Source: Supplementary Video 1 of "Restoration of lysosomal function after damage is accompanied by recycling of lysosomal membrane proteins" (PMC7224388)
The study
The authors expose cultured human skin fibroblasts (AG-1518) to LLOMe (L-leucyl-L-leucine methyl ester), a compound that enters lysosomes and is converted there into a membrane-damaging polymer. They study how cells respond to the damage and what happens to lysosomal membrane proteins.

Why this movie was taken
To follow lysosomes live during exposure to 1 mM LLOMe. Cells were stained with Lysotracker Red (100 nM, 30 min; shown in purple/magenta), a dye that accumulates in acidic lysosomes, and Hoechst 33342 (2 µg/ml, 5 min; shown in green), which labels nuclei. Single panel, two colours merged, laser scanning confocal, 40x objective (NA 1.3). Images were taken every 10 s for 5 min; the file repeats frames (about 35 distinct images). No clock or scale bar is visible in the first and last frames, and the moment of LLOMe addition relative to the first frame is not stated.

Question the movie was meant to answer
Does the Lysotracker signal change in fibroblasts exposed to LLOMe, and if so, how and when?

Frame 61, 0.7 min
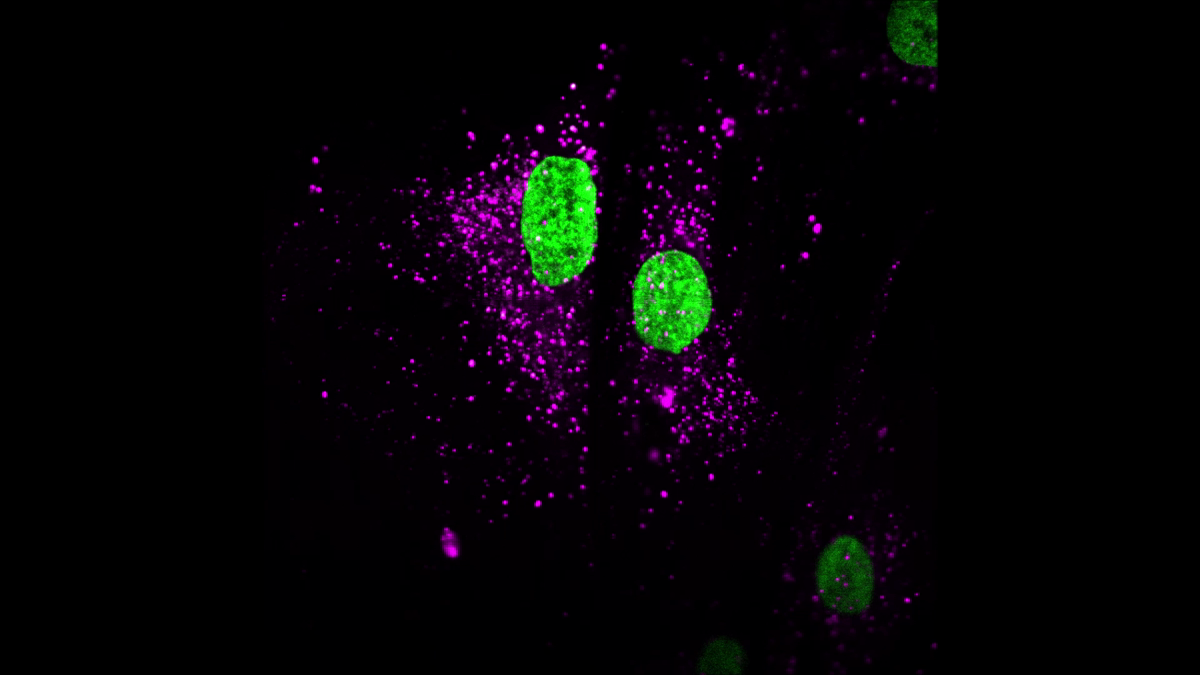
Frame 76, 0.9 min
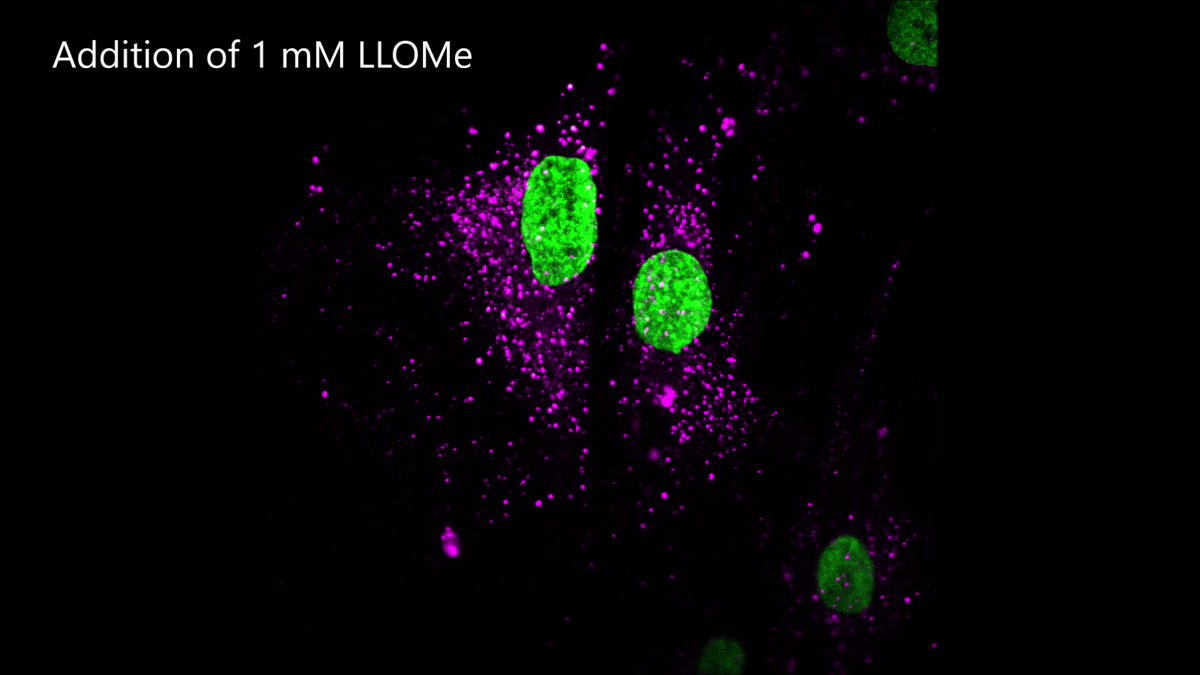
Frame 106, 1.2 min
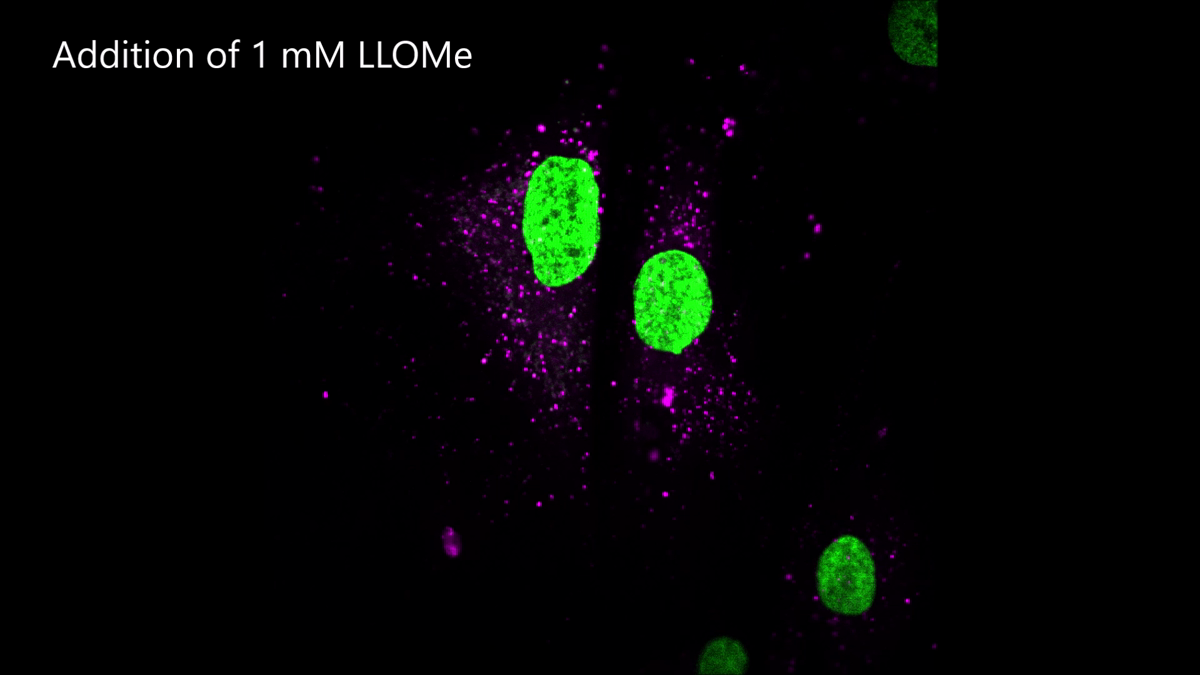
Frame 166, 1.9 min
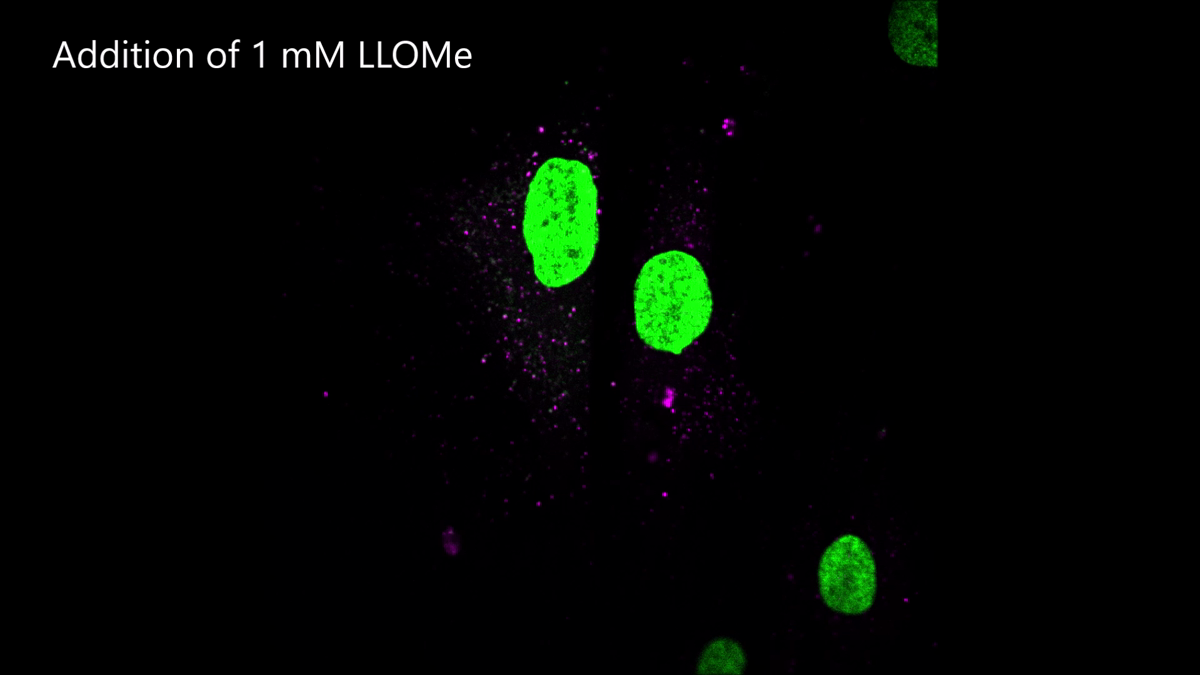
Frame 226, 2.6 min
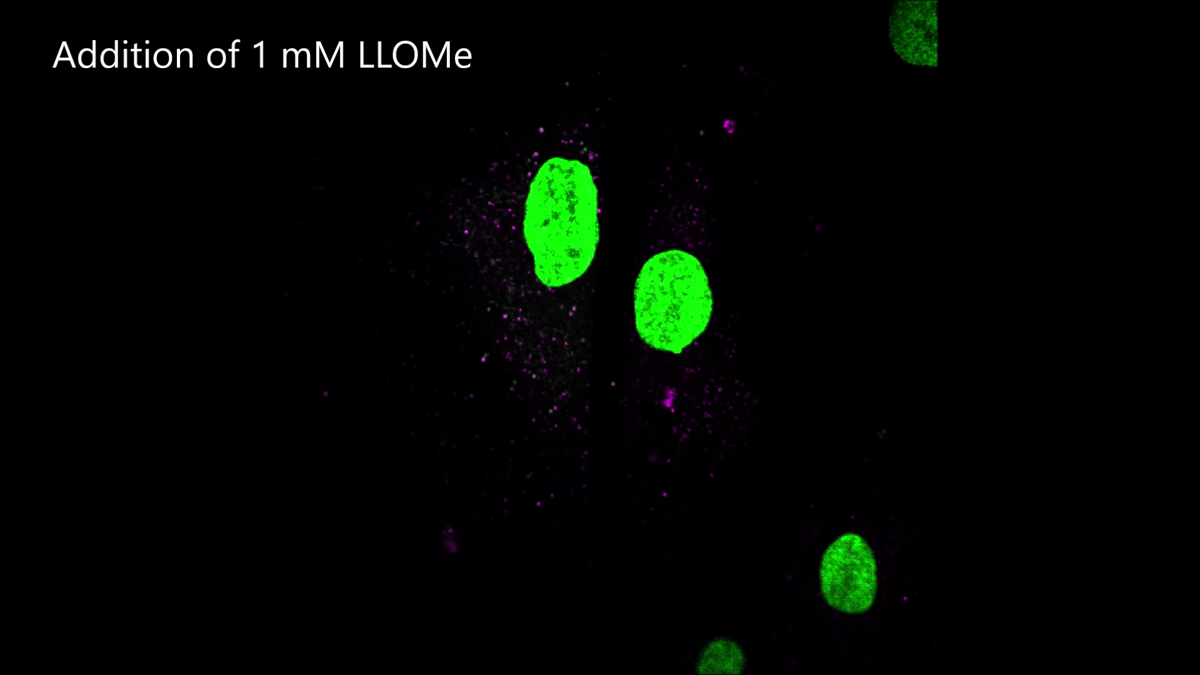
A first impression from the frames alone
Nuclear Hoechst signal jumps as lysosomes lose Lysotracker. Frames: nuclear Hoechst is steady before LLOMe. It rises abruptly between about 1.1 and 1.2 min, in the same interval as the steep Lysotracker loss, then slows as dye loss slows. The notes measured about a twofold rise in the lower-right nucleus, and the central nuclei saturate. Established: Hoechst is a weak base and can be held in acidic compartments. Inference: damaged lysosomes may release a stored Hoechst pool that binds DNA within seconds, so a nuclear dye would act as an indirect reporter of lysosomal leakage. Alternatives are a focus or gain change at the moment of addition, altered plasma membrane permeability or dye efflux, or a chromatin response. The upper-right nucleus dims at first, which argues for caution.

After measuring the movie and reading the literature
Nuclear dye jump coincides with a focus shift
When the lysosome-damaging drug is added, four of the five visible nuclei brighten and the fifth dims, and because lysosome spots near two of those nuclei brighten or dim along with them before losing their own dye, at least part of the jump is probably the microscope's focal plane moving rather than dye leaking into nuclei.

First, what cannot be tested: there is no z-stack, vehicle control, second movie or DNA-independent nuclear marker, so neither focus movement nor dye release is directly seen.

Fibroblast lysosomes lose Lysotracker soon after LLOMe, and the first reader saw nuclear Hoechst jump with it, suggesting release of a lysosomal Hoechst store. Brightening is real in 4 of 5 nuclei: between frames 61 and 106 the lower-right rises 2.2-fold, the bottom one 2.4-fold, and unsaturated parts of the two central ones 1.3 to 1.4-fold. The fifth, upper right, falls 23%. The rise starts at frame 76.

Frame 76 is informative because Lysotracker is not yet being lost. In the lower-right cell 34 of 39 lysosome puncta brighten with the nucleus; in the upper-right cell 0 of 21 brighten and 12 dim, as does the nucleus. Two dyes in different organelles moving together, oppositely at two ends of the field, is what a moving focal plane does. The same coupling appears as drift before LLOMe. A further test run after my first draft agrees in the lower-right cell: after addition, small wobbles of nuclear Hoechst follow residual Lysotracker, r=0.83 over 18 points, where release predicts opposition. The lower-right nuclear edge also sharpens from about 5.4 to 3.7 pixels. The nucleus thought best to read is thus the most focus-compromised.

Several results limit this. The wobble test is null in the other three cells, where one dye is saturated or nearly gone, and the two ends of the field do not wobble oppositely. Its slope does not predict a two-fold jump. Central nuclear edges barely change, lower-right texture is largely kept, and left-cell puncta show no clear gradient. The dimming upper-right nucleus does not refute release, since focus could mask a rise. A modest true increase from release, uptake or reduced efflux may lie underneath, above all in the central nuclei. The late slow rise in the lower-right nucleus accompanies shrinkage of its outline.

The paper uses the movie only for Lysotracker loss; its Methods give no wash or addition details, and no figure I opened shows live Hoechst. The proposed principle is known: acridine orange relocates after LLOMe, and doxorubicin moves from damaged lysosomes to nuclei. Only the dye would be new. Whole-nucleus z-stacks, vehicle addition and H2B-GFP would settle it.

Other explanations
1. Release of a lysosomal Hoechst pool as a substantial part of the rise (about 15-20%).
For: overlaps in time with dye loss; weak-base relocation is established; 2 of 2 central nuclei brighten with little edge change.
Against: 1 of 5 nuclei dims although its cell's in-plane Lysotracker fell 98% by frame 106. This is weak evidence, because the focus shift that I infer would itself dim that nucleus and could hide a rise. In the right, lower-right and bottom nuclei brightening is ahead of dye loss, also weakened by focus. Cytoplasmic green near the left nucleus rises from 0.46 to about 1.7 and then decays, ambiguous: dequenching, release, focus or colour cross-talk. Untested: any direct measure of a lysosomal Hoechst pool.

2. Continued uptake, blocked efflux or altered plasma-membrane permeability (about 10%).
For: slow late rise in the lower nuclei. Against: no general rise before addition. Methods give only dye dose and time, with no wash or addition details, so it cannot be excluded.

3. Nuclear contraction: fits part of the late rise (lower-right half-maximum area about 2700 to 2036 px), not the jump, when the area was flat or larger (2584, 2684, 2728 px at frames 76-106).

4. Global gain change: under 3%, as one nucleus dims while four brighten.

5. Video colour compression: darkens green under magenta, but excluding overlapped pixels leaves the lower-right texture result unchanged. The gain itself was measured with such pixels excluded.

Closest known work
Nearest, PMC10459729 (opened passages): acridine orange, a weak base, leaks from LLOMe-exposed lysosomes almost immediately, with Lysotracker imaged 1 min after LLOMe. Same agent and principle; differs in dye, and it says acridine orange does not intercalate DNA in living cells.
PMC5261000 (opened passages): lysosomal doxorubicin moves to nuclei after thiosemicarbazone-induced membrane damage. Same lysosome-to-nucleus idea; differs in agent, drug, Pgp dependence and 30 min scale.
PMC7674423 (opened passages): Hoechst 33342 is protonatable and its fluorescence depends on pH, DNA and membranes; no lysosomal damage.
PMC6123973 (opened passages): warns that disturbing the slide while adding dye loses focus in live Hoechst measurements.
PMC6756094 (abstract in search only): trapped palbociclib released from acidic vesicles.
What would be new is only the dye: no nuclear Hoechst rise after LLOMe was found, in searches limited to titles and abstracts of open papers. This movie does not establish it.

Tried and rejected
Global gain change: rejected (1 of 5 nuclei dims). Codec cross-talk as the cause: rejected. Shrinkage as the cause of the jump: rejected. See-saw tilt from post-addition wobble: not supported (lower-right against upper-right r=-0.25 in a check, 0.11). Same-cell wobble test: positive in 1 of 4 cells, uninformative or null in 3; the pre-addition version has only 4 points per cell and is not relied on. Upper-right dimming as a refutation of release: downgraded, since focus could cause it. Within-nucleus gain gradients are partly set by saturation in the central nuclei and also run left-right, so they are not used as main evidence. Green cytoplasmic puncta counts (36-50 before, 17 at frame 103, 79-109 at 118-163) were not taken as lysosomal Hoechst content. Central texture correlations set aside for saturation.

